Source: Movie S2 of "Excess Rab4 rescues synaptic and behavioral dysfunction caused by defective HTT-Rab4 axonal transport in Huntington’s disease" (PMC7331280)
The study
The authors image fluorescently tagged proteins moving inside axons of dissected, living third-instar Drosophila larvae, and use fly genetics, mouse brain extracts and human neurons, to ask which vesicles HTT and the small GTPase Rab4 travel on.

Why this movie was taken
It is one of a set of simultaneous two-colour recordings testing pairs of proteins in larval segmental nerves. This larva expresses Rab4-mRFP (red) and YFP-tagged amyloid precursor protein, APP-YFP (green), in neurons. Both colours were recorded at the same time through a beam splitter on a wide-field fluorescence microscope (500 ms exposure) and merged into one panel; overlapping red and green appears yellow. The movie has 150 frames; the printed clock (apparently min:s) runs from 00:00.000 to 02:29.207, about 1 s per frame. The white bar is a scale bar; its length is not given for this movie. Which end lies toward the cell bodies or the synapses is not stated.

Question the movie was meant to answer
How do Rab4 and APP puncta behave in the same axons, and do the two labels travel together or separately?

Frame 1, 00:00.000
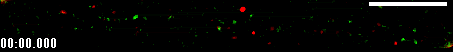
The segmental nerve of this larva is a bundle of motor and sensory axons linking the ventral nerve cord to the body wall, and its axons depend on vesicle traffic along microtubules. In other work on fly larvae, kinesin-1 carries APP, a transmembrane protein that leaves the Golgi in small vesicles, toward the synapse, and dynein brings cargo back. Rab4 is a small GTPase that, when GTP-bound, sits on membranes, classically early and recycling endosomes, where it recruits effectors; whether HTT links it to motors is the study's wider question. Here the test is whether Rab4 and APP share a carrier: if so, their puncta should coincide and move as one.

At the start, the axons hold both labels as discrete puncta, as expected for membrane-bound cargo. APP puncta are numerous and mostly small, whereas Rab4 puncta are fewer and include one much larger, brighter body, possibly a cluster of endosomes or a stalled accumulation. Most puncta carry one label; in the close-up, the APP vesicle near that large body shows no detectable Rab4. Overlap is limited to a few sites, chiefly at the two ends of the field, and in a wide-field view of bundled axons it could be vesicles lying above one another. Motion can't yet be judged.

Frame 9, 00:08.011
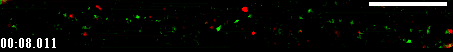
Rab4 membranes are now moving in both directions along these axons, at different speeds, with no detectable APP on the clearest movers. One Rab4 punctum near the left end covers about a fifth of the scale bar in 3 s, stalls, then backs up more slowly. That run, pause and reversal suggests opposing motors, probably kinesin and dynein, sharing one cargo. Another sits still until about 5 s and then runs rightward, and a third, near the right end, moves rightward throughout. Two more Rab4 puncta approach from opposite sides and end up touching; they may be fusing, or about to pass in neighbouring axons.

The large Rab4 body creeps rightward while the smaller punctum beside it stays put, so the creep is not whole-nerve drift and the body is not fully stalled.

Several brighter APP puncta stay near their starting positions, though small ones are too faint and intermittent to track. Left of the large body, a Rab4 punctum that overlaps an APP punctum at the start slides off it leftward by about 6 s while the APP stays, suggesting two carriers that merely lay together.

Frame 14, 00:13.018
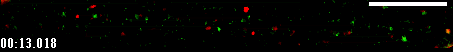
Rab4 membranes keep travelling without detectable APP, and one close pair now separates. At the left end, the Rab4 punctum touching an elongated APP structure slides away leftward while the APP stays put, so they were neighbours, not one carrier.

Rab4 carriers switch state within seconds. One near the left end pauses, runs rightward from about 9 to 11 s, then slips slightly back; the elongated one beside it holds still until about 11 s, then heads left. Brief motor engagement and release could explain this. A fainter Rab4 punctum instead runs steadily rightward for a quarter of the scale bar in 4 s, reaching a nearly stationary one. The large body still creeps rightward.

APP is not wholly static: a bright punctum toward the right end shifts left, mostly between 9 and 10 s, then stops, with no visible Rab4.

The exception is at the right edge, where Rab4 shifts left and increasingly overlaps APP. They could share a carrier, or Rab4 may be passing over an APP vesicle.

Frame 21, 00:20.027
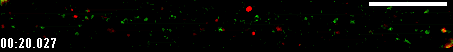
Rab4 and APP membranes mostly keep moving separately, now with clearer APP motion. Beneath the large Rab4 body, an APP punctum advances rightward by about a tenth of the scale bar in 7 s, without detectable Rab4, while that body creeps only about a third as far. The two probably have separate motor attachments.

Toward the right end, the bright APP punctum stretches at about 16 s and is two by 18 s, one edging left. A carrier may have divided, or two overlapping vesicles moved apart.

Near the left end, the elongated Rab4 structure resolves into a slowly drifting part and a faster one that runs left, meets another Rab4 punctum at about 18 s, then emerges beyond it. This looks like passing rather than fusion. A Rab4 punctum farther right also runs left, then nearly stops at 18 s.

At the right edge, overlapping Rab4 and APP creep left together throughout, weakening the earlier passing explanation and favouring a shared or tethered carrier.

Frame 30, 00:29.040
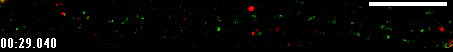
The two labels still behave largely as separate cargoes, and the best candidate for a shared carrier has weakened. At the right edge, the APP signal that overlapped Rab4 at 20 s lies to its right by 22-23 s, while Rab4 barely moves; my earlier preference for a shared or tethered carrier now looks doubtful.

Near the left end, one Rab4 punctum runs left about 15% of the scale bar in 4 s, then slows. The brighter one beside it pauses at 22-24 s, then moves left to an APP punctum already there, so their new overlap may be only an encounter.

To the right of the large Rab4 body, a fainter Rab4 structure stretches at 22 s and becomes two: one stays, the other travels left without APP. An endosome may have divided, or overlapping vesicles separated.

The APP punctum beneath the large body reverses and edges left while that body creeps right. Toward the right end, one of the two recently separated APP puncta glides left, gradually slowing, without detectable Rab4.

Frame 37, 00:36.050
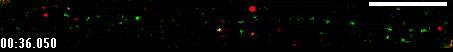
Rab4 carriers leave APP behind again, which supports reading the overlap near the left end at 29 s as an encounter. The bright Rab4 punctum there travels left by about a fifth of the scale bar in 7 s. It loses its APP contact by 31 s, and a brief new contact at 34 s is gone by 36 s. In the pair just above it, one Rab4 punctum runs left from about 32 s while its partner lags, suggesting separately driven carriers.

One faint structure behaves differently. At the upper border of the nerve, just beneath the scale bar, Rab4 and APP signals overlap and move right together by about an eighth of the bar, stopping at about 35 s. They could share a carrier, although linked vesicles or an autofluorescent body might look the same.

Left of the large body, Rab4 lying against the right side of a stationary APP punctum overlaps it clearly from 33 s, while other faint Rab4 puncta approach from both sides. Neither overlapping label moves, so this may be docking or vesicles in neighbouring axons.

APP also moves alone: a punctum right of centre drifts left after 32 s, without detectable Rab4. The large Rab4 body barely creeps.

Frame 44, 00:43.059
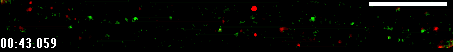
Rab4 carriers keep changing speed independently of one another and mostly without APP. Near the left end, the bright Rab4 punctum moves slowly until 38 s, then runs left faster, covering about a fifth of the scale bar over the interval. Its companion leads until it halts at about 41 s, and the bright one draws level. This again suggests separate motor engagement.

Toward the right end, a faint Rab4 punctum glides left by nearly half the scale bar from 37 to 43 s, slowing steadily, with no detectable APP.

The overlapping APP-Rab4 punctum left of the large body stays put for the full 7 s, so that contact is lasting, but a faint Rab4 punctum beside it departs rightward at 36-38 s. The site could be a stalled shared carrier or stacked vesicles. At the right edge, a Rab4 membrane emerges leftward from the dense double-labelled mass at the nerve's lower border after 41 s without APP, so at least part of that mass is separable Rab4 cargo.

Right of the large body, a nearly stationary Rab4 structure elongates and brightens at 42-43 s, perhaps as another endosome arrives.

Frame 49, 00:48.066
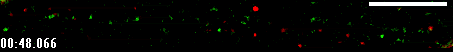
Rab4 carriers keep running without APP and meet it only in passing. At the left edge, a Rab4 membrane travels left by nearly a quarter of the scale bar in 5 s. A bright APP punctum enters from that edge at about 45 s and moves slowly right, so the two come together at about 47 s and Rab4 can no longer be made out by 48 s. Since they travelled toward each other, this is probably an encounter or vesicles in neighbouring axons.

Above it, the bright Rab4 punctum accelerates left over a similar distance, while its companion waits until 45 s and then moves more slowly, probably through separate motor engagement.

Right of the large body, a faint Rab4 punctum runs rightward from the elongated structure by about half the scale bar, leaving a stationary part. My suggestion of an arriving endosome now looks incomplete: a carrier passed through or split off.

The lasting APP-Rab4 overlap left of the large body loses all detectable Rab4 at 48 s, within one second, though one frame cannot prove separation. Toward the right end, an APP punctum glides left without visible Rab4, and near the edge the bright Rab4 punctum runs left onto APP by 48 s.

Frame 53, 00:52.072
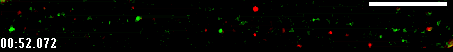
APP and Rab4 membranes part again at the left edge. The APP punctum there advances rightward by just under a tenth of the scale bar, fastest at first, with no clear Rab4 signal moving with it. The leftward-moving Rab4 that met it probably just passed. APP stretches along the axon at 49-51 s, then compacts, perhaps as motors pull it or overlapping vesicles shift.

Left of the large Rab4 body, APP stays put with Rab4 on either side but none detectable on it through 52 s, supporting separation and weakening the stalled shared-carrier idea.

The Rab4 carrier that ran right from the elongated structure slows sharply, moving only about an eighth of the scale bar. Farther right, a Rab4 punctum moves right, then stops at about 50 s; its brightening at 52 s could reflect a second arrival. One bright Rab4 punctum near the right end retains partial APP overlap but barely moves, so co-transport remains untested there.

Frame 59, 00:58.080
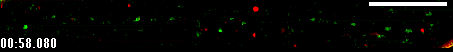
Rab4 carriers resume transport and part from APP at the one site where co-transport remained untested. The bright Rab4 punctum near the right end starts moving left, by just under a tenth of the scale bar, with no detectable APP on it from 54 s.

Left of the large body, a faint Rab4 runner slides leftward onto the stationary APP punctum, covers it at 53 s and emerges on its far side by 55 s, leaving the APP in place. It passed rather than docked. A small APP punctum runs left just ahead of it, so the two may share an axon.

The Rab4 carrier that had slowed right of the large body accelerates after 53 s and runs right by over half the scale bar. It passes a faint Rab4 punctum, which stays put, and reaches APP only at 58 s. Just beyond, the Rab4 punctum that brightened at 52 s is two at 53 s, supporting a second carrier passing through.

At the left edge, APP advances right by nearly a fifth of the scale bar, with Rab4 touching its leading side only intermittently. At the nerve's upper border, by contrast, the faint double-labelled structure reverses: both labels shift left together by about a tenth of the bar after 54 s, again like one carrier.

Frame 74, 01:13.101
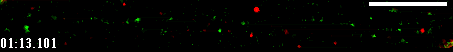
Rab4 and APP carriers pass each other in both combinations, supporting mostly separate transport. The rightward Rab4 runner that reached APP at 58 s lies about a fifth of the scale bar farther right by 60 s, leaving APP behind, and keeps going until about 64 s. Conversely, left of the large body an APP punctum glides left by about a fifth of the scale bar over 15 s, past a nearly stationary Rab4 punctum at 63 s without carrying it along.

Farther left, a Rab4 punctum and an APP punctum run left along the same line. APP leads by about a tenth of the scale bar at 58 s, Rab4 closes the gap, and the labels overlap while still moving at 65-68 s; by 70 s the APP is clear and Rab4 only faint. The changing gap argues against one rigid carrier. More likely two carriers followed one axon at slightly different speeds, though a loose tether is possible.

At the left edge, APP almost stops, then edges back after 68 s, perhaps as opposing motors balance; faint Rab4 contacts it only intermittently. Beneath the large body, which barely moves, two Rab4 puncta creep apart in opposite directions after about 66-68 s, again arguing against nerve drift.

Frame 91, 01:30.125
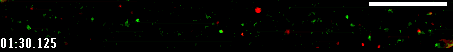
Rab4 carriers run on without APP, and two now use nearly the same path. Toward the right end, one comes into view at 75 s, travels left by just over half the scale bar by 82 s, then halts abruptly and from about 89 s edges back. A second follows along that line from 84 s by about a third of the bar and stops by 88-89 s, well short of the first. Motors probably disengaged or met opposition, perhaps at local obstacles in a shared axon, but the movie shows no obstacle.

Farther left, one Rab4 punctum moves steadily right while its neighbour edges left, pauses at about 82-87 s, and reverses rightward, again suggesting opposing motors regulated on each carrier.

The bright Rab4 punctum near the right end meets APP again. APP drifts in from its left, overlaps it from about 75 s, and lies on its right by 88-90 s, while Rab4 edges left. Opposite drift suggests two carriers sliding past each other. Left of the large body, another Rab4 punctum creeps left and reaches the stationary APP by about 88 s.

At the left edge, APP separates into a larger and a smaller part by 76-79 s; the larger one barely moves. A carrier may have divided, or overlapping vesicles separated.

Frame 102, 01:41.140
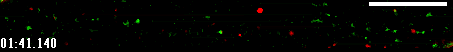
Rab4 carriers reverse direction individually and still leave APP behind. Of the two that ran left in succession toward the right end, the leader now runs back right by about 15% of the scale bar, fastest at 92-94 s. It nears its slowly creeping partner at about 96 s, then heads left again, mostly after 99 s. This back-and-forth fits kinesin and dynein alternating on one carrier, and weakens my earlier idea of a simple local obstacle.

The bright Rab4 punctum near the right end edges left by under a tenth of the bar, and the APP that partly overlapped it stays behind, again suggesting an encounter rather than co-transport.

Left of the large body, the Rab4 punctum that crept in from the right lies over the bright, stationary APP punctum from 92 s through 101 s. It has almost stopped there, so this could be docking or simply a slow carrier crossing in a neighbouring axon. The left-edge APP cluster also stays in place; its changing outline needn't mean fission or fusion.

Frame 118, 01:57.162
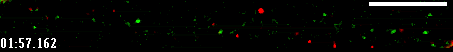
Rab4 and APP carriers continue to move separately, and the clearest run is again Rab4 without detectable APP. The leading Rab4 punctum toward the right end edges left until about 106 s, then accelerates, covering roughly three-quarters of the scale bar over the interval, and slows after 112 s. It streaks at its fastest, possibly from motion during the exposure, and passes another Rab4 punctum that barely moves. Probably its motors, rather than bulk flow, set this pace, and passage without a stop further weakens my local-obstacle idea. Its follower waits, steps right at 110-111 s, then runs left from about 113 s.

APP moves alone too: the left-edge punctum creeps right by under a tenth of the bar after 106 s with no consistent Rab4. Near the right end, the Rab4 punctum that left APP behind keeps edging left.

At the overlap left of the large body, Rab4 slides slowly across the stationary APP, from its centre to its left margin by 117 s, and grows fainter on the way. That slow passage favours two carriers lying one above the other over a stalled shared one.

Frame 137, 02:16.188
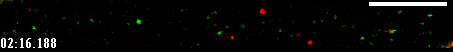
A leftward Rab4 runner toward the right end covers about three-quarters of the scale bar, pausing at 122-125 s and advancing most between 126 and 130 s, and carries no detectable APP. It appears to pass another Rab4 punctum creeping right, suggesting opposite motor activity on individual carriers. By 130 s it reaches a nearly stationary Rab4 punctum, which briefly shows a trailing tail and remains enlarged through 136 s. The two may have fused, docked or stopped one over the other in different axons.

Near the right end, the Rab4 punctum that earlier left one APP structure behind moves left by about 15% of the bar to a second, nearly stationary APP punctum. It overlaps APP from about 127 s, then almost stops on its far side. Because Rab4 arrived alone, this contact doesn't show a shared carrier.

At the left edge, APP drifts slightly right and back without consistent Rab4. Left of the large body, the slow Rab4 punctum emerges from the left side of the stationary APP and is just clear of it by about 131 s. It entered from the right and left on the other side, so it passed APP rather than sharing a stalled carrier with it.

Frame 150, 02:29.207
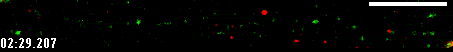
The two Rab4 membranes that met by 130 s now separate, so my suggestion that they may have fused looks wrong. By 138 s the brighter one has moved right by about a sixth of the scale bar; it then reverses, crosses its dimmer neighbour at about 142 s and ends just over a third of a bar to the left. The dimmer one moves right after the crossing. They probably passed in close but separate paths, each driven by its own motors, and neither carries detectable APP.

APP again moves alone: a punctum near the left end glides left by about a fifth of the bar, nearly stopping after 147 s. To the right of the large body, APP brightens abruptly by 145 s without Rab4; it may have arrived or come into focus.

Near the right end, Rab4 touches APP but barely moves, so co-transport there remains untested. Overall, the clear runs favour mostly separate carriers, though dim co-labelling can't be excluded.

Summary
Larval axons move membrane cargo along microtubules. In other work kinesin-1 carries APP (PMC6896704), whereas kinesin-2, a kinesin-3 and probably dynein move Rab4 vesicles (PMC13070254). Here APP and Rab4 mark mostly different puncta, and each punctum starts, stops and reverses on its own schedule. Rab4 carriers made the clearest runs: rightward over half the scale bar at 53-58 s, and leftward about three-quarters of it at 102-117 s and again by 136 s. Others reversed within seconds (0-8 s, 92-101 s), probably as opposing motors on one carrier traded dominance. Most traced APP puncta moved more slowly or stayed put, as in the left-edge advance at 49-58 s and the leftward glide at 58-73 s, though many small ones were too faint to follow. Rab4 often met APP and then left it. The large Rab4 body crept rightward by just over a quarter of the scale bar in 149 s, while the smaller Rab4 punctum beneath it ended farther left, so nerve drift doesn't explain this.

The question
In these axons Rab4 and APP mostly travel separately. Only about 6% of Rab4 puncta have APP at their centre, against 3% expected by chance; the same measure gives 95% in the study's HTT-Rab4 movie and 73% for Rab4 with nSyb. The clear runs carry one detectable label, and overlaps come apart (6, 31, 48, 55 and 60 s). There are possible exceptions. At the nerve's upper border, one faint double-labelled structure moved right and then back left with both labels together (29-58 s), the best candidate for a shared carrier. Farther left, Rab4 and APP ran left along one line (about 55-68 s), but the gap between them changed, which fits two carriers in one axon better. The right-edge pair that crept left together at 13-20 s later separated. The dense overlap at the right edge is cut off by the field. A shared minority, or dim second labels, can't be excluded, and wide-field imaging stacks neighbouring axons.

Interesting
1. The large Rab4 body creeps unevenly: fastest in the first 29 s, almost stopped at about 57-80 s, then moving right again. It could be an endosome cluster or a swelling pulled by few or opposed motors. The creep is clear, its identity unknown. Electron microscopy, endosome and lysosome markers, or reduced kinesin dose could test this.

2. Three Rab4 puncta overlap one nearly stationary APP punctum left of that body after the first slides off it. One lingers (33-47 s) and vanishes within a second, one crosses quickly (52-55 s), and one slides slowly from its right side to its left (88-131 s). Passage in neighbouring axons explains the crossings; the first could be docking or a loss of focus. Confidence is moderate for passage and low for docking. Labelling single axons, with confocal or super-resolution imaging, would distinguish them.

3. The double-labelled structure at the upper border keeps both labels through a run, a pause and a reversal. It could be a rare shared endosome, two tethered vesicles or an autofluorescent body. Joint motion in the first minute is fairly clear, its meaning uncertain. Imaging larvae that express only one label would test bleed-through and autofluorescence.

